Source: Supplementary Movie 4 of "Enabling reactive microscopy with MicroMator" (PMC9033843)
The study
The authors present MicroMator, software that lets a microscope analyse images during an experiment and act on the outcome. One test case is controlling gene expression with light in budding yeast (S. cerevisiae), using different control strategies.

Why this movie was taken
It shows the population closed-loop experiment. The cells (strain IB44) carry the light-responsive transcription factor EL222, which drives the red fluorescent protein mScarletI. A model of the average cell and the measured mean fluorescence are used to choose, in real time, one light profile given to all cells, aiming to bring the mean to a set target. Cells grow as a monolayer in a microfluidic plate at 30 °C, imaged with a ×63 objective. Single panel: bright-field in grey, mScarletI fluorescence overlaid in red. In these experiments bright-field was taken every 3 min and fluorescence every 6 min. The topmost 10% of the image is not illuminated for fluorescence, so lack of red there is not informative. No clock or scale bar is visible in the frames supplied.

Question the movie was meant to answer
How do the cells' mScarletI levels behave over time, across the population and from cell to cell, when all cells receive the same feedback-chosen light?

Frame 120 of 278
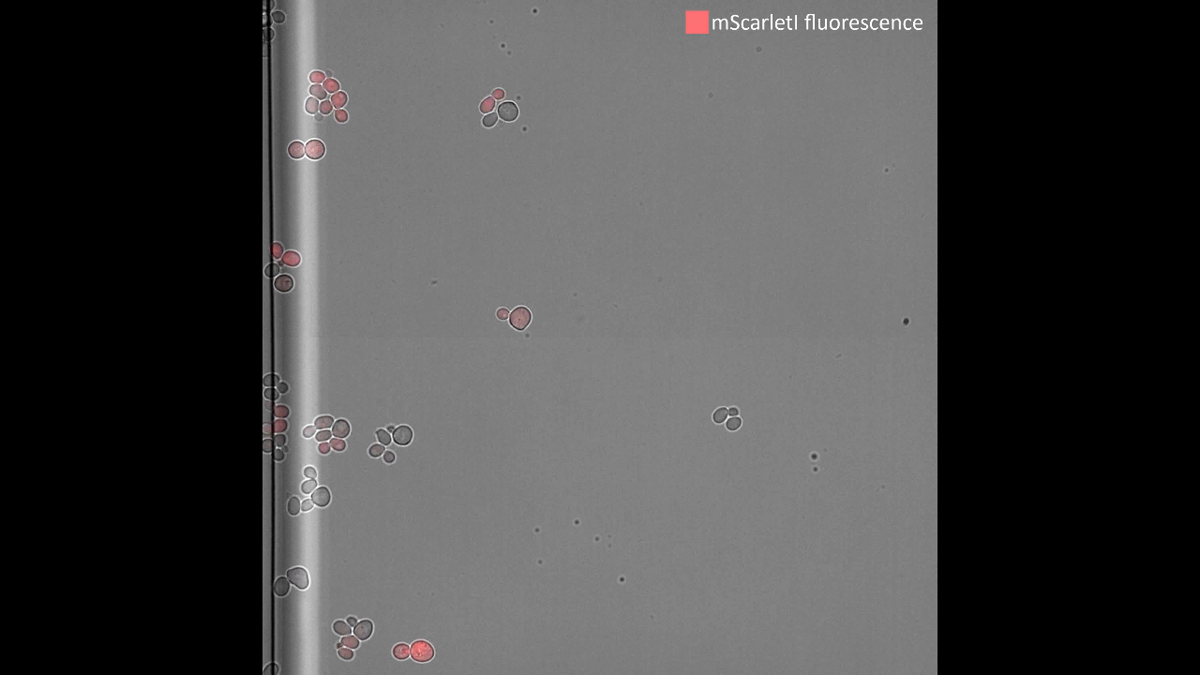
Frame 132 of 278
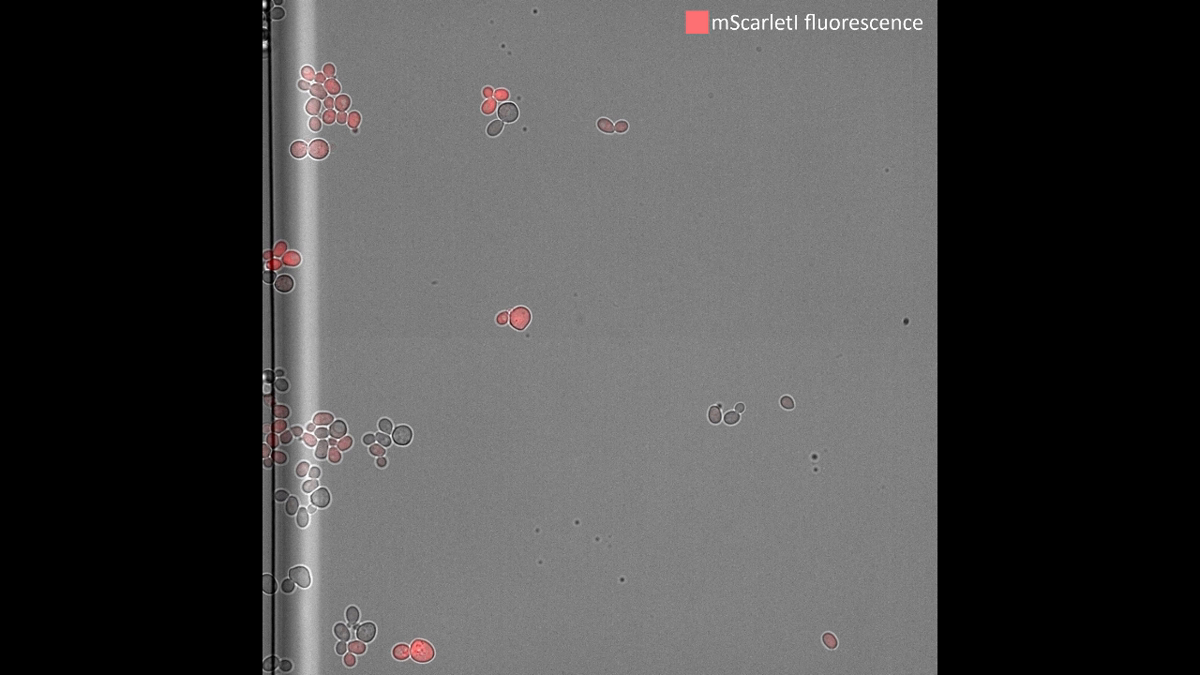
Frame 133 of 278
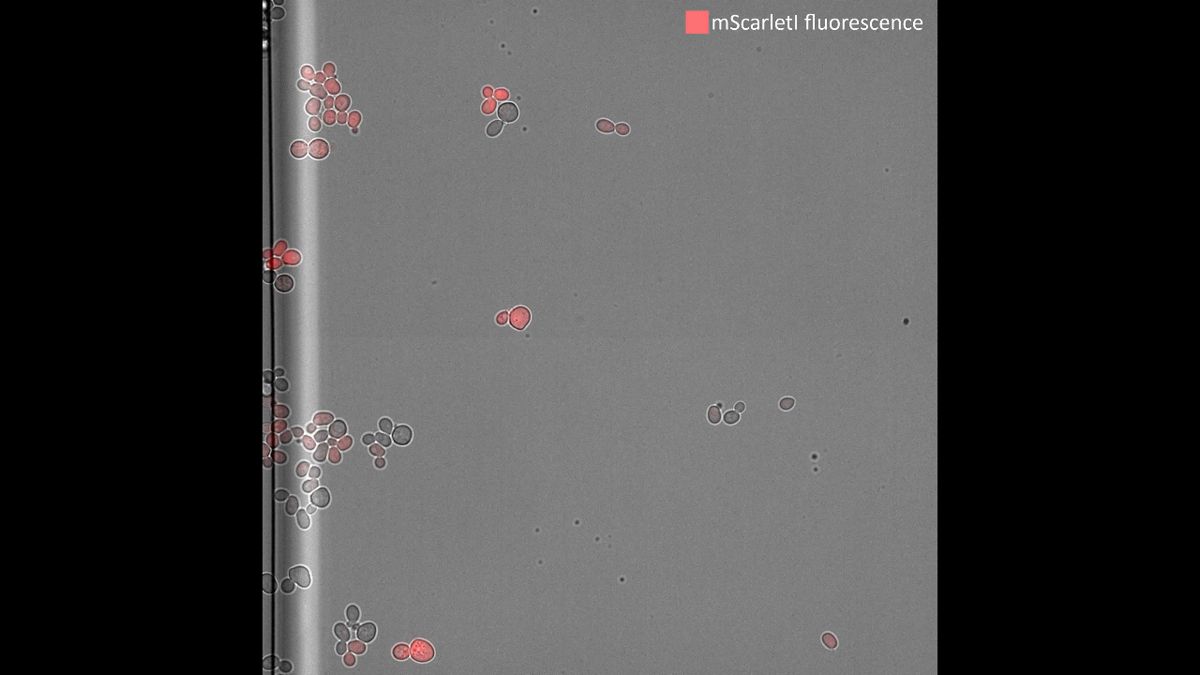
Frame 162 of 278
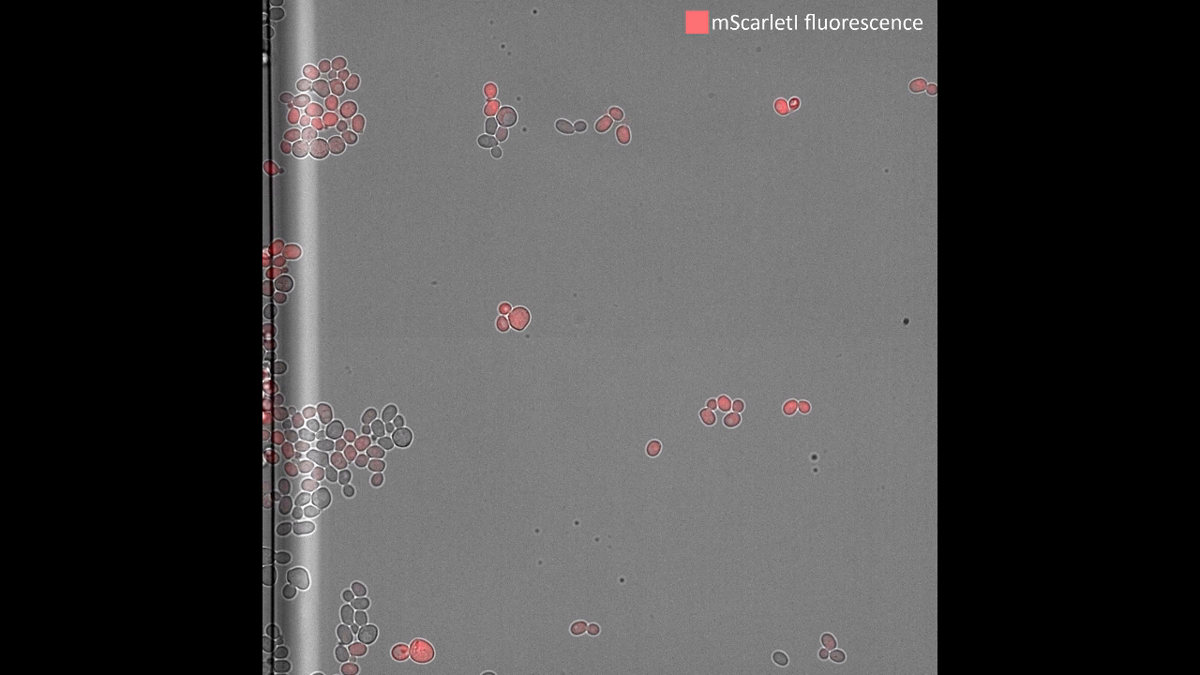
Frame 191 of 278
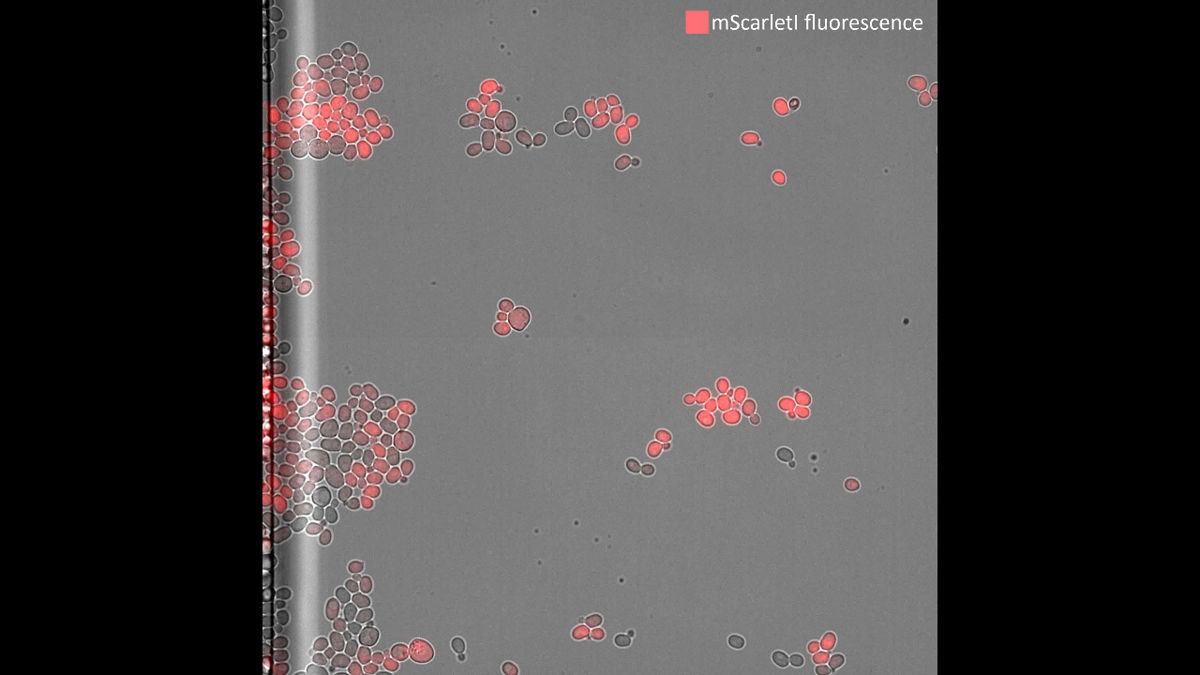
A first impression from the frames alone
One mother founds a bright branch through her first daughter and a dim branch through later daughters, under the same light. Seen: the first daughter fluoresces by frame 113 and her branch becomes intense by frames 126-133, while the mother and her next daughters stay nearly dark (frames 120-162). The dim side gains only weak signal during the later rise, and a paler zone around the large mother is still visible at frames 264-278. Known: a stable reporter shared through the bud neck should start mother and daughter at similar levels. Inference: the split arises around their separation and then persists for several generations. Possible causes are unequal EL222 dose (for example plasmid or copy-number change), a slowly switching promoter state, or a defect of the old mother passed to later daughters. Shared light could not correct any of these.

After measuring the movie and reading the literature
Same light, unequal red in yeast sister branches
In one yeast family given the same light, five sister branches made very different amounts of a red protein, but not as 'first daughter bright, later daughters dim': 1 of the 4 later daughters also founded a bright branch, and several cells changed level.

The cause cannot be tested here: the movie is a scaled overlay of one reporter. What can be tested is who became red and when.

A large mother carries a tiny bud at the start. That bud, her first daughter in view, reddens soon after separating, while the mother stays nearly dark. By frame 133 the first daughter's branch averages 82 display units and the mother 3. The family lies inside the lit area, and the brighter branch is nearer its edge. This part of the observation stands.

The birth-order rule does not. At frame 129 the second daughter and her bud vanish from the mother's side and a budded pair appears 125 pixels away; the main cell matches in size and signal, the bud less well. That pair founds a bright colony. The third daughter becomes middling, the fifth starts middling and fades, and only the fourth stays dim. So 1 of 4 later daughters was bright. The mother also induced later.

I checked 5 other families in the movie by eye. One shows the same bright-first-daughter, dim-mother pattern, one is uncertain, one is reversed, and two show no split. Three large mothers, including this one, are dim, which favours an age effect; two other large founders are bright, and size does not predict brightness across the field.

Net red gain per area over frames 156-180 was 3.4, 2.1, 1.1, 0.7 and 0.08 for the first-daughter, second-daughter, mother, third- and fourth-daughter branches. The rates differ, though the display floor exaggerates ratios, and the dimmest branch also grew least.

My best guess is inherited, drifting responsiveness, most likely EL222 amount. The source model gives EL222 a lifetime of about 220 minutes, and earlier work with the same promoter links output to EL222 amount. Against it, a simulation with source parameters seldom gives so large a split, and the source model itself under-predicts variance at its first peak. Slow promoter switching remains open. Plasmid loss does not apply, as cassettes are integrated.

The paper plots broad single-cell spread here (Fig 3d) and in other light experiments (Supp Fig 6). I found no pedigree of this experiment, and the authors told reviewers that mother-daughter analysis went beyond the study. What remains new is a one-family illustration of known variability. Tagged EL222 with a second reporter, followed through pedigrees, would decide between dose and promoter state.

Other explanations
1) Slow promoter or chromatin on/off state: about 18%. FOR: D4 near zero for about 35 frames while growing; abrupt onsets; EL222-dose model falls short. AGAINST: graded intermediate levels; extrinsic noise mostly dominates in PMC6117348. Untested: needs two reporters.
2) Old-mother defect passed to later daughters: about 8%. FOR: large mothers are dim in the index, lower and mid families; large cells are dimmer in the open-loop movie (median 19.6 against 34.8 overall, f150, 6 large cells). AGAINST: 1 of 4 later daughters bright; M itself induces; large centre and bottom founders are bright and the right family is reversed; no area-signal correlation in this movie.
3) EL222 copy change: about 3%. Cassettes are integrated, so plasmid loss does not apply; tandem-copy loss would not easily reverse.
4) Artefact as the whole cause (floor, vacuole, focus, uneven light): about 5%. The stimulated area starts at row 54 and the family lies at about row 80 or below; D1's branch is nearer the edge but brighter.
5) Wrong D1 pedigree: about 4%, because of the held frames. Separately, the D2 transfer is inferred across one frame (about 93% likely); if wrong, the bright-later-daughter evidence fails.

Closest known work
Nearest opened: PMC6117348 (Benzinger & Khammash 2018; passages). Same: yeast, EL222, 5xBS-CYC180 promoter, broad mostly extrinsic variation linked to VP-EL222 amount. Differs: no family pedigrees in passages read. What is left as new is only a one-family pedigree of unequal branches.
PMC10300134 (passages opened): noise of El222-LIP in yeast and copy-number effects. Differs: no lineage split in passages read.
Not opened, abstracts only: PMC6345792 (lineage-tree noise theory), PMC2745563 (slow FLO11 promoter switching), PMC7598927 (old-mother damage).

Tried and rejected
- First-versus-later-daughter rule: fails, D2 bright.
- Same direction as a general rule: clear in 1 of 5 other families, reversed in 1.
- Cell size: no correlation in this movie; but 3 dim large mothers are noted.
- Equal synthesis hidden by growth: rejected for these branches.
- Light edge: family lies inside the stimulated box.
- Source-parameter EL222 noise: rarely reproduces the split; simulation used half the stated burst size.
- Ring-threshold segmentation missed red cells; replaced.
- Not runnable: raw intensities, tagged EL222, second colour, copy number.

